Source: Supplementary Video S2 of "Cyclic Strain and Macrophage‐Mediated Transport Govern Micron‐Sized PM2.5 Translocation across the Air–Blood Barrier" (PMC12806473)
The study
The authors build a lung-on-a-chip model of the air-blood barrier, with human A549 epithelial cells and HUVEC endothelial cells on opposite sides of a porous, stretchable PDMS membrane (8 µm pores, 20 µm thick). They add macrophage-like dTHP-1 cells (THP-1 treated with PMA) and polystyrene particles as stand-ins for PM2.5, and test what affects particle passage, including cyclic stretching.

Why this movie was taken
To follow individual live dTHP-1 cells and particles in the barrier. Green: A549/HUVEC co-culture. Red: dye-labelled dTHP-1 cells. Blue: 2 µm fluorescent polystyrene particles. Confocal z-stack time-lapse; the large panel is the view in the plane of the cell layer, and the strips at the top and right are orthogonal side views through the depth. Dashed circles mark regions chosen by the authors. The printed clock runs from 1 min 4 s to 10 min 40 s, about 1 min per frame (inferred). The scale bar's length is not stated, nor is whether strain was applied in this recording.

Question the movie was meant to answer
How do individual dTHP-1 cells and the 2 µm particles behave at the barrier over time?

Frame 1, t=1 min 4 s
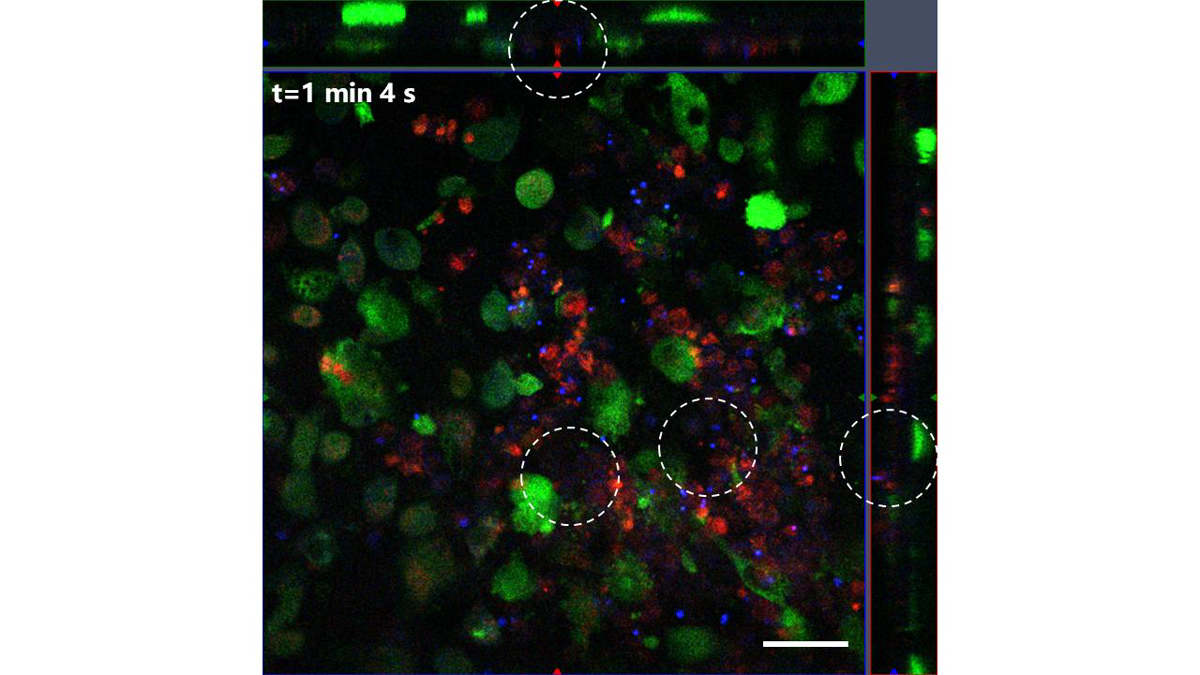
This is a simplified alveolar wall: A549 epithelium and HUVEC endothelium sit on opposite faces of a porous membrane, with dTHP-1 cells standing in for macrophages. In the lung, epithelial and endothelial junctions restrict what crosses, while macrophages probe the surface with actin-driven protrusions and engulf particles. A 2 µm particle is an easy meal for a phagocyte and much smaller than the 8 µm pores, so cells rather than the membrane should be the main obstacle. The movie asks whether dTHP-1 cells hold particles in place, carry them, or move across the barrier themselves.

At this point the dTHP-1 cells are already among the barrier cells, mostly as small rounded bodies in clusters. Particles are scattered singly and in small groups; some touch or overlap dTHP-1 signal, while others appear free. Overlap in one plane cannot separate uptake from attachment. The co-culture cells vary from rounded to spread and do not form a continuous sheet in this plane, although the dark spaces may be membrane or cells at another depth. The side views show barrier cells at two levels, with most dTHP-1 and particle signal near the dimmer one. The circled side view holds an exception: one particle lies clear of that level, on the side away from the bright barrier cells, with a little dTHP-1 signal beside it. It is out of focus in the plane of the cell layer, where the left circled region shows almost nothing beside its bright barrier cell.

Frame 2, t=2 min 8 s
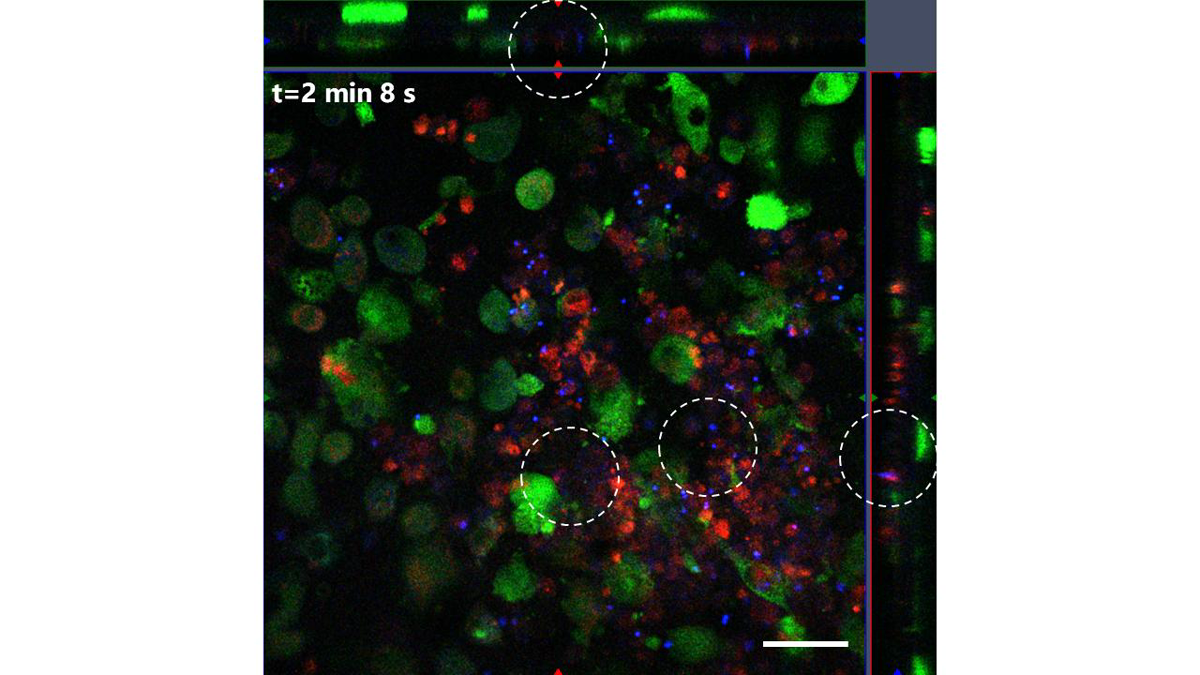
Most of the barrier holds still over this minute, and that says something about the particles. A free 2 µm sphere in water should drift several of its own diameters in a minute by Brownian motion, though less close to a surface. A typical particle here shifts by only about a third of its apparent diameter, and the loose trio away from strong dTHP-1 signal keeps nearly the same spacing. Most are therefore probably stuck to cells, membrane or secreted material, or already inside cells, although a few move by more than a diameter. The A549/HUVEC cells also keep their shapes and places.

The particle in the circled side view approaches the dimmer cell level from its far side. It closes about a third of its distance to that level and now overlaps dTHP-1 signal brightly. Because the distance is measured against the cells, which drift in depth together, whole-sample drift does not explain it. In the plane of the cell layer, a small spot of dTHP-1 signal with faint particle signal appears beside the bright barrier cell of the left circled region, at the matching place. A dTHP-1 cell drawing in its cargo or extending a protrusion around it would fit, as would a particle rolling on a cell surface. In the other circled side view the narrow dTHP-1 streak fades, which a very small shift through that thin section could cause. Neither uptake nor crossing is shown yet.

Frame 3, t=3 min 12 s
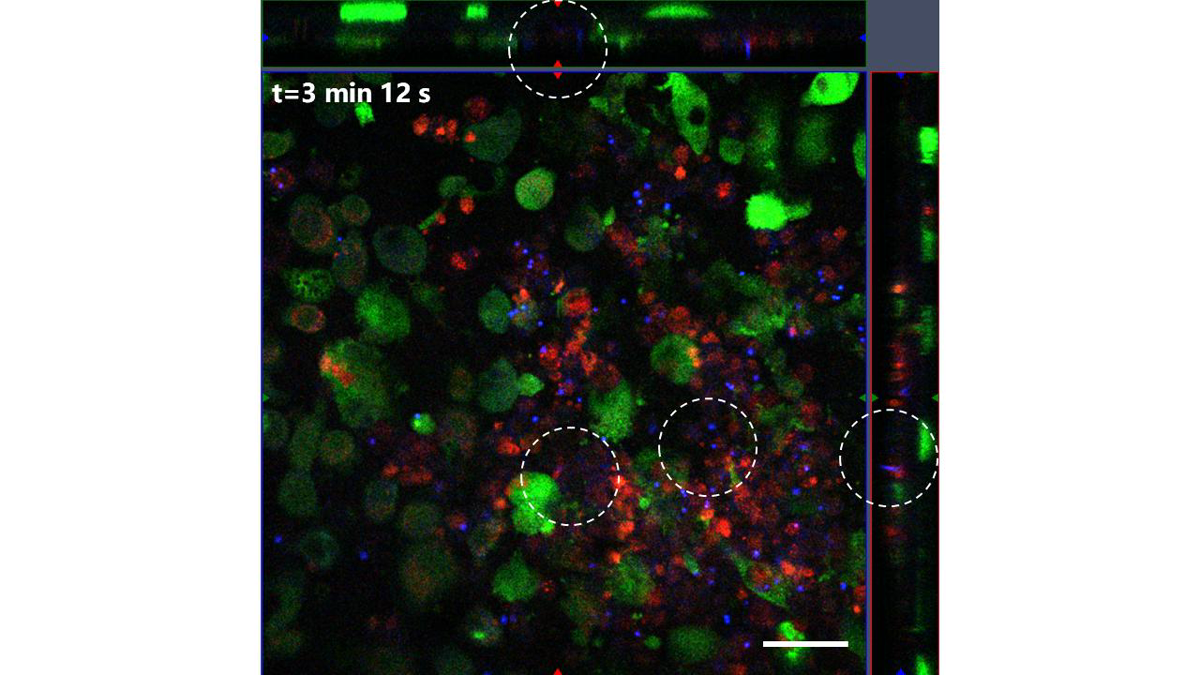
The particle approaching the dTHP-1 cells now starts to move sideways, while the rest of the barrier stays almost static. In the left circled region it slides about one and a half of its apparent diameters away from the bright barrier cell, and the circled side view shows the same step. Its depth relative to the cell level hardly changes: it is still centred a little on the far side, so this minute brings no advance across the barrier.

dTHP-1 signal, a small spot beside the bright barrier cell a minute ago, now stretches out from that spot along the particle's path. A dTHP-1 cell extending a thin protrusion with the particle on or in it would look like this, although most of that cell may lie outside the plane. Passive rolling is less likely, because dTHP-1 signal goes with the particle.

Most particles elsewhere, including the loose trio, move by about a fifth of a diameter, supporting the view that they are held. Macrophages often crawl only about a micrometre per minute, so little displacement of whole dTHP-1 cells is expected here, and none is clear.

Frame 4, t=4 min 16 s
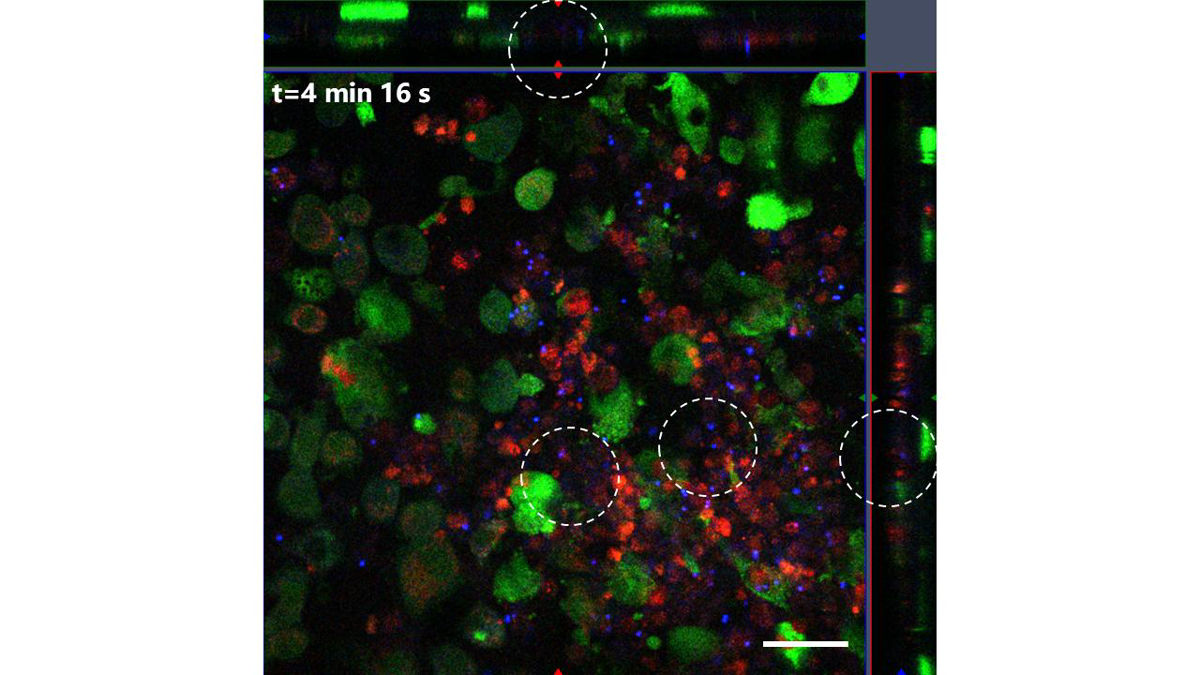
The particle in the left circled region makes its largest move, with dTHP-1 signal travelling alongside. In one minute it goes about 2.7 apparent diameters farther from the bright barrier cell, and it comes into sharp focus in the plane of the dTHP-1 cells, having been faint and on the far side of them before. It has therefore risen into their level. Two small dTHP-1 patches flank it at the new place, while a separate dTHP-1 spot stays behind beside the barrier cell. No other particle is near enough to be easily confused with it.

The bright particle signal leaves the circled side view because the particle slides out of that thin section; it has not come loose or vanished. The dim particle signal left there, slightly beyond the cell level, is probably its out-of-focus blur.

Taking the particle as 2 µm across, this is at least about 5 µm in a minute. In other macrophages, phagosomes holding 1–3 µm beads average 1.9–2.5 µm/min (PMC5719076), so ordinary transport inside a resting cell seems slow for this step. A protrusion extending or retracting, or a cell edge moving with its cargo, is a better guess. Neighbouring particles hold their places. The particle has entered the dTHP-1 level from outside, but it has not reached the level of the bright barrier cells, and the membrane is not labelled.

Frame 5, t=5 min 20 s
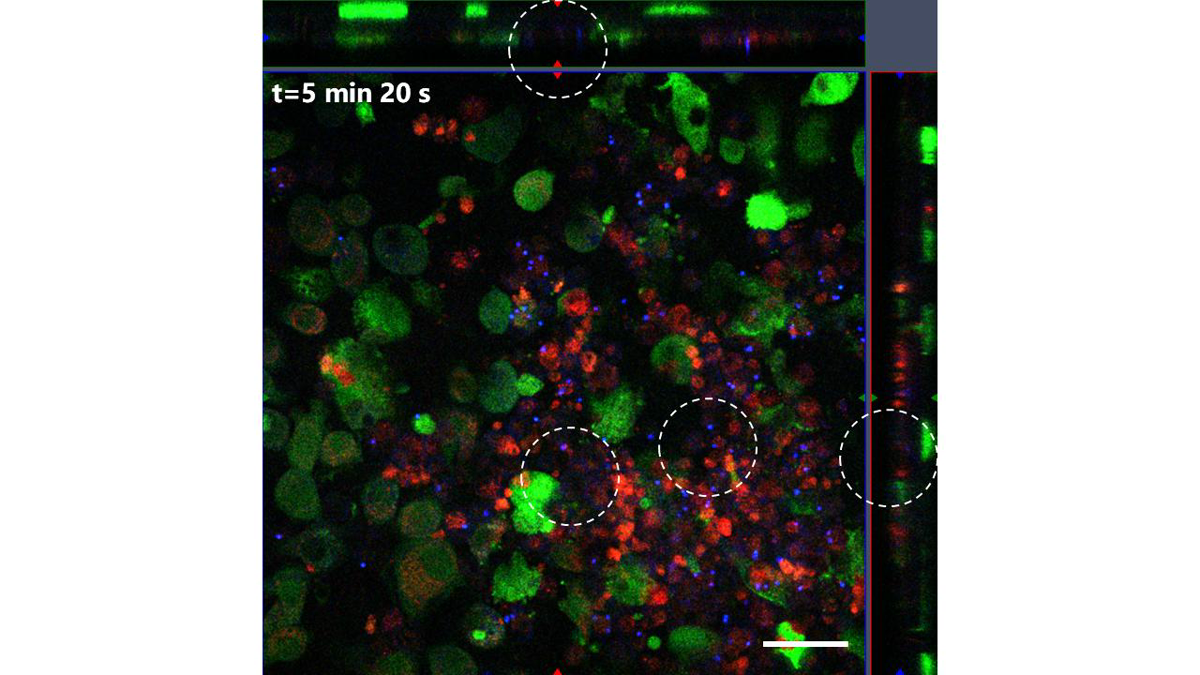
The particle in the left circled region keeps going, more slowly, within a barrier that is otherwise nearly still. It moves about 1.3 of its apparent diameters farther from the bright barrier cell, in the same direction as before, while nearby particles barely move. That contrast rules out whole-field drift. dTHP-1 signal still overlaps it and trails from one side, which fits a particle attached to or inside a dTHP-1 cell and drawn along by its moving edge.

The spot of dTHP-1 signal beside the barrier cell does not follow. It may be another cell, or a piece or foot of the same cell still attached there.

A second particle, in the dark gap just outside the right circled region, also moves, by about one diameter. It carries no clear dTHP-1 signal and becomes sharper, so it seems to be settling or sliding on something out of view rather than riding a visible macrophage.

The displayed plane shifts slightly in depth relative to the cells, enough to explain why several barrier cells look different inside. Faint particle signal in the circled side view is probably blur from the particle now beside that section. No particle or dTHP-1 cell is seen reaching the bright barrier-cell level.

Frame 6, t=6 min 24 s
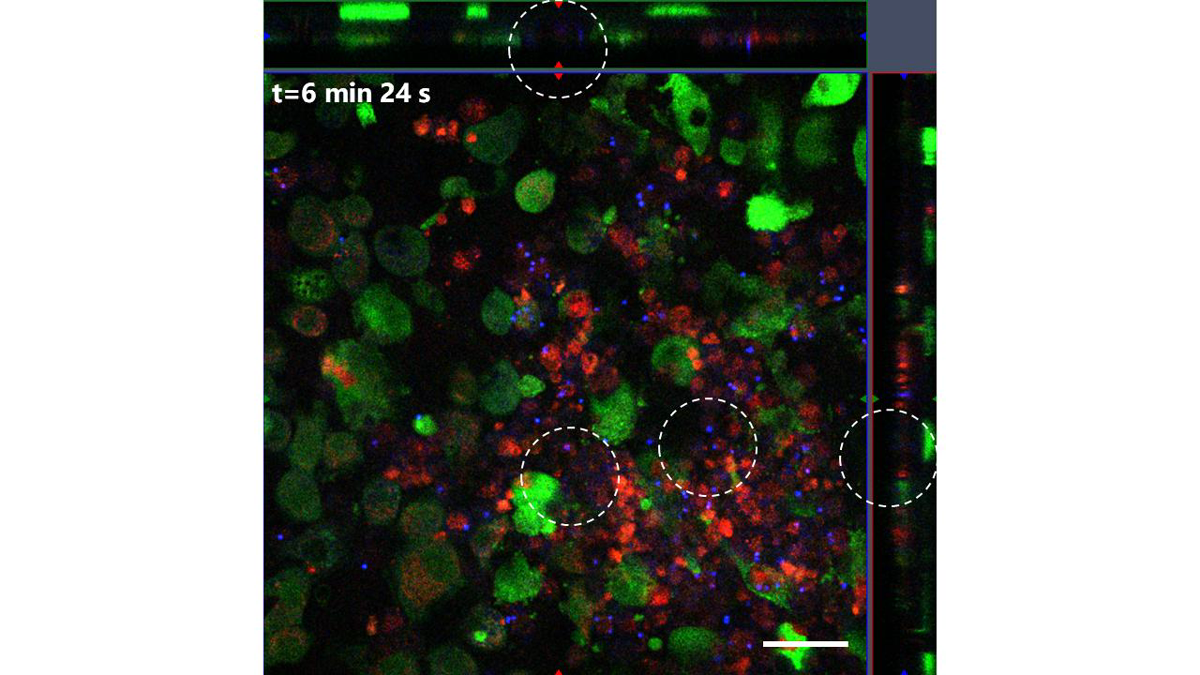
The particle in the left circled region now almost stops. After sliding for three minutes with dTHP-1 signal, it moves by only about half its apparent diameter while keeping that signal at its side. A run followed by a halt suits cargo moved by one extension or retraction of a cell edge. It could also suit a phagosome, since 2 µm phagosomes in other macrophages often make long pauses (PMC5719076), though the earlier step was fast for that.

The particle in the dark gap beside the right circled region keeps moving by about one diameter without clear dTHP-1 signal. Association with a visible dTHP-1 cell is therefore not the only way particles move here.

Clusters of particles on and beside dTHP-1 cells keep nearly the same arrangement, which again argues that most are held, by adhesion or after uptake. The dTHP-1 cells also keep their positions, including the pair lying over a spread barrier cell, so there is no sign of directed crawling.

Faint barrier-cell edges and one thin process become clearer, but a slight depth change could reveal them. In the side views, particle signal along the dTHP-1 column is somewhat stronger at the same level, with no crossing seen.

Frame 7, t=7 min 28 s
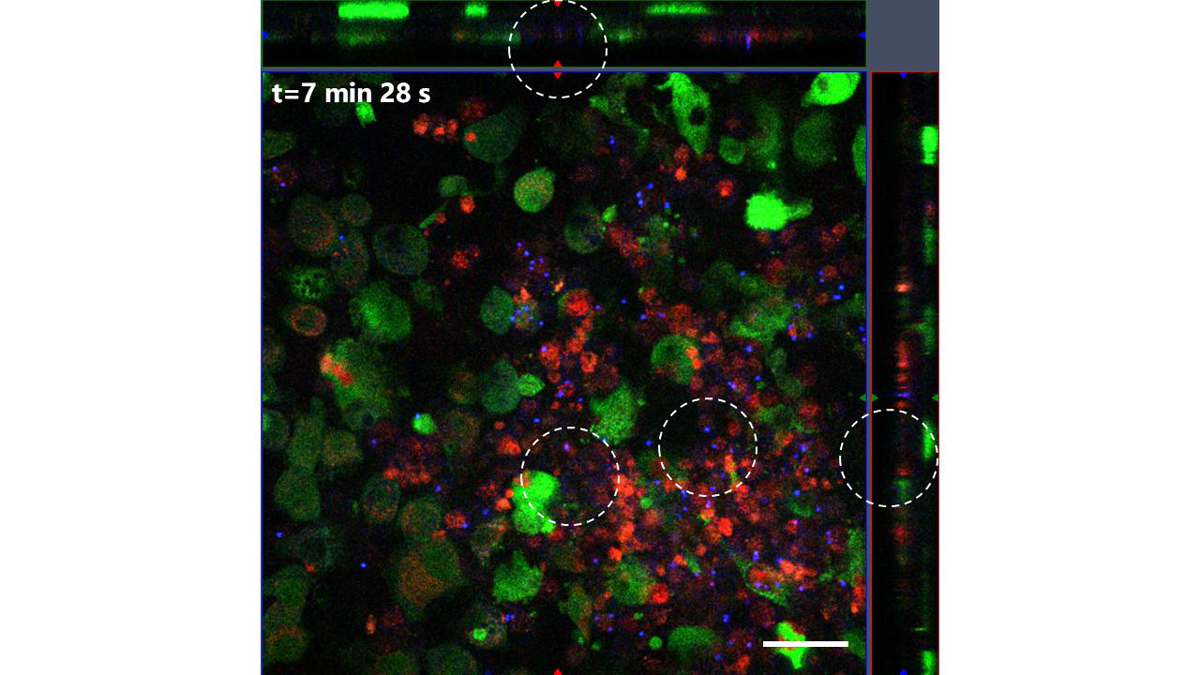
The barrier is essentially at rest over this minute, with particles and dTHP-1 cells held in place. In the left circled region, the particle that travelled earlier now stays put beside its dTHP-1 signal, so its movement was a run of a few minutes that has ended. That weakens the idea of a steadily crawling carrier; one extension or retraction of a dTHP-1 cell's edge, followed by renewed adhesion, would explain both the run and the stop.

In the right circled region, the particles stay within about a quarter of a diameter of their last positions, and the particle in the dark gap beside it also pauses. dTHP-1 cells clustered on barrier cells keep their particles in nearly the same arrangement, as expected for engulfed or firmly bound cargo.

The side views show particle signal still beside dTHP-1 signal at the same level, with no crossing.

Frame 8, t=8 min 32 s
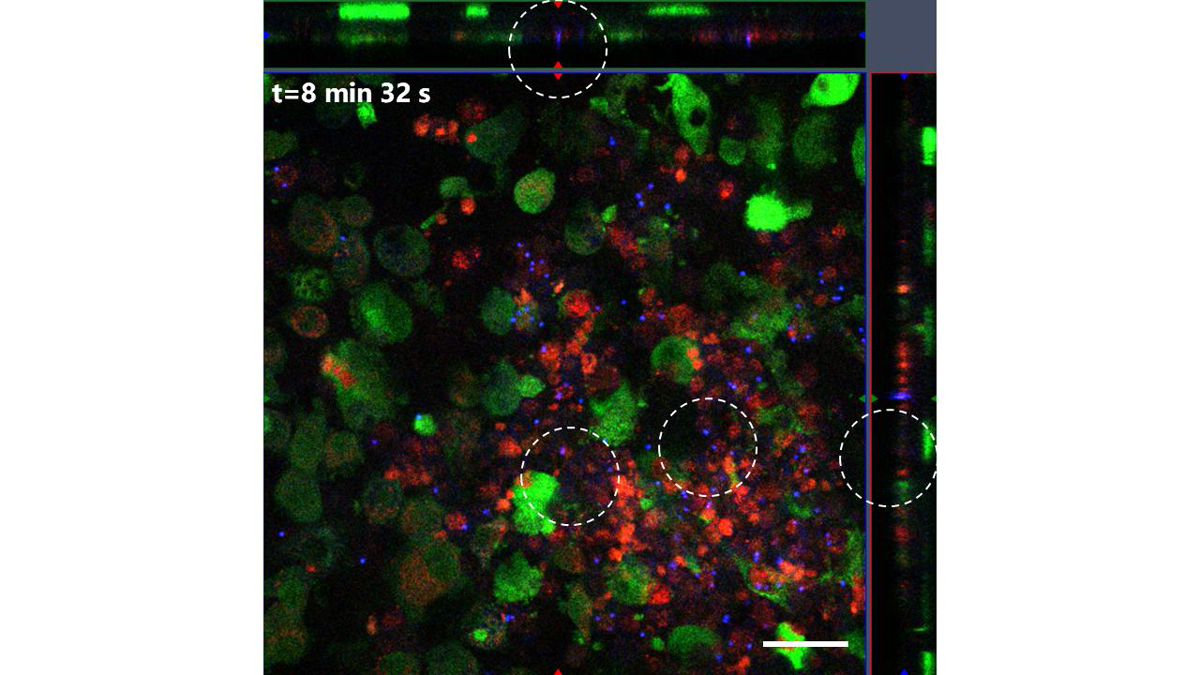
A particle held at the rim of a dTHP-1 cell now lies where the two side-view sections meet, so both show it strongly. It is not the particle that left the circled side view at 4 min 16 s. It lies nearly a scale-bar length away and has been visible in the plane of the cell layer throughout, touching the edge of the same rounded dTHP-1 cell. Its own shift over this minute is less than half its apparent diameter, so a small slide with the cell's rim into these thin sections explains the change. Its streak along depth is probably optical blur, because its centre stays level with the dTHP-1 cells, giving no evidence of crossing.

The particle that travelled earlier, in the left circled region, moves again by about one diameter, slightly back toward the bright barrier cell, and still touches dTHP-1 signal. A rocking attachment or a pull by the cell's cortex could do this.

In the right circled region, the upper of two particles shifts by about half a diameter past its steadier neighbour. The dTHP-1 clusters otherwise stay put with their particles, still without directed crawling.

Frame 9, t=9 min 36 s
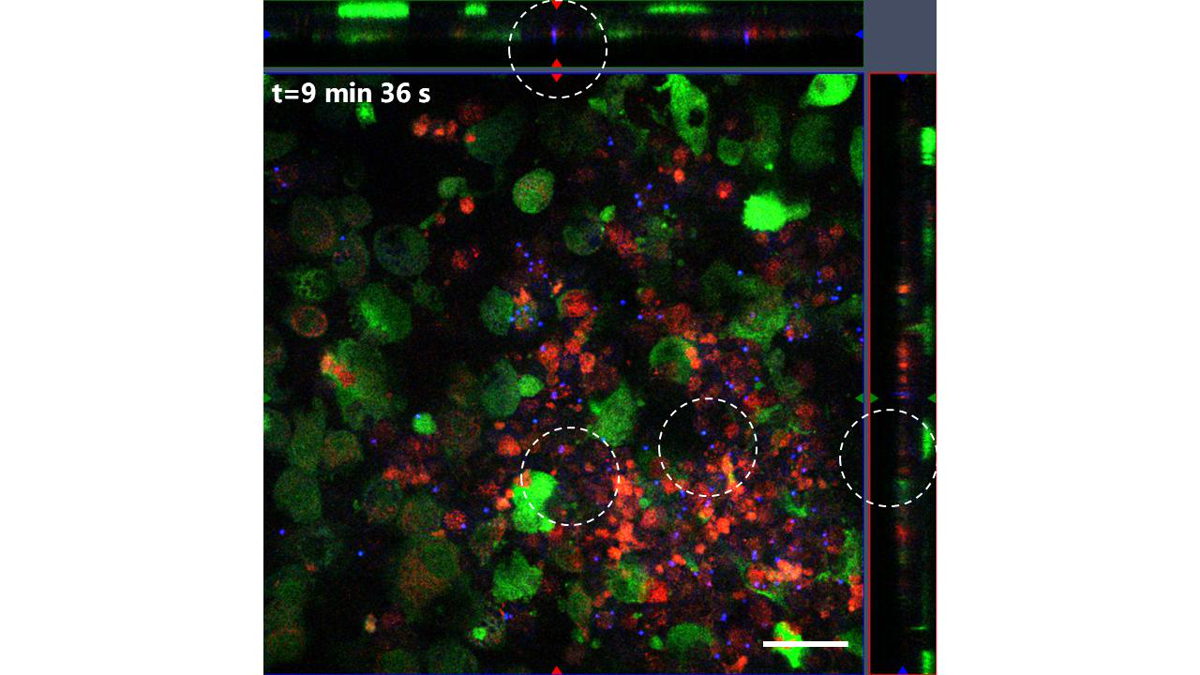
The particles and dTHP-1 cells stay together over this minute, with only small shifts. The particle on the rim of the dTHP-1 cell keeps its signal in one side view but fades in the other. It moves about half its apparent diameter relative to its neighbours, and the whole field shifts by about a third of a diameter in the same direction, so together they carry it out of one thin section while leaving it in the other. Its own part of that shift suits a particle carried along as the dTHP-1 cell's rim stretches or slides, or one rocking on its attachment.

In the right circled region, the two particles keep nearly the same spacing, while a dTHP-1 cell beside them becomes a little more distinct, perhaps through a small depth change. In the left region, the particle keeps its place, and the dTHP-1 signal beside it looks fuller, against one side of the particle. That could be more of the carrier cell entering this plane; closure around the particle cannot be resolved. Particle signal remains at the dTHP-1 level, with no crossing or directed crawling seen.

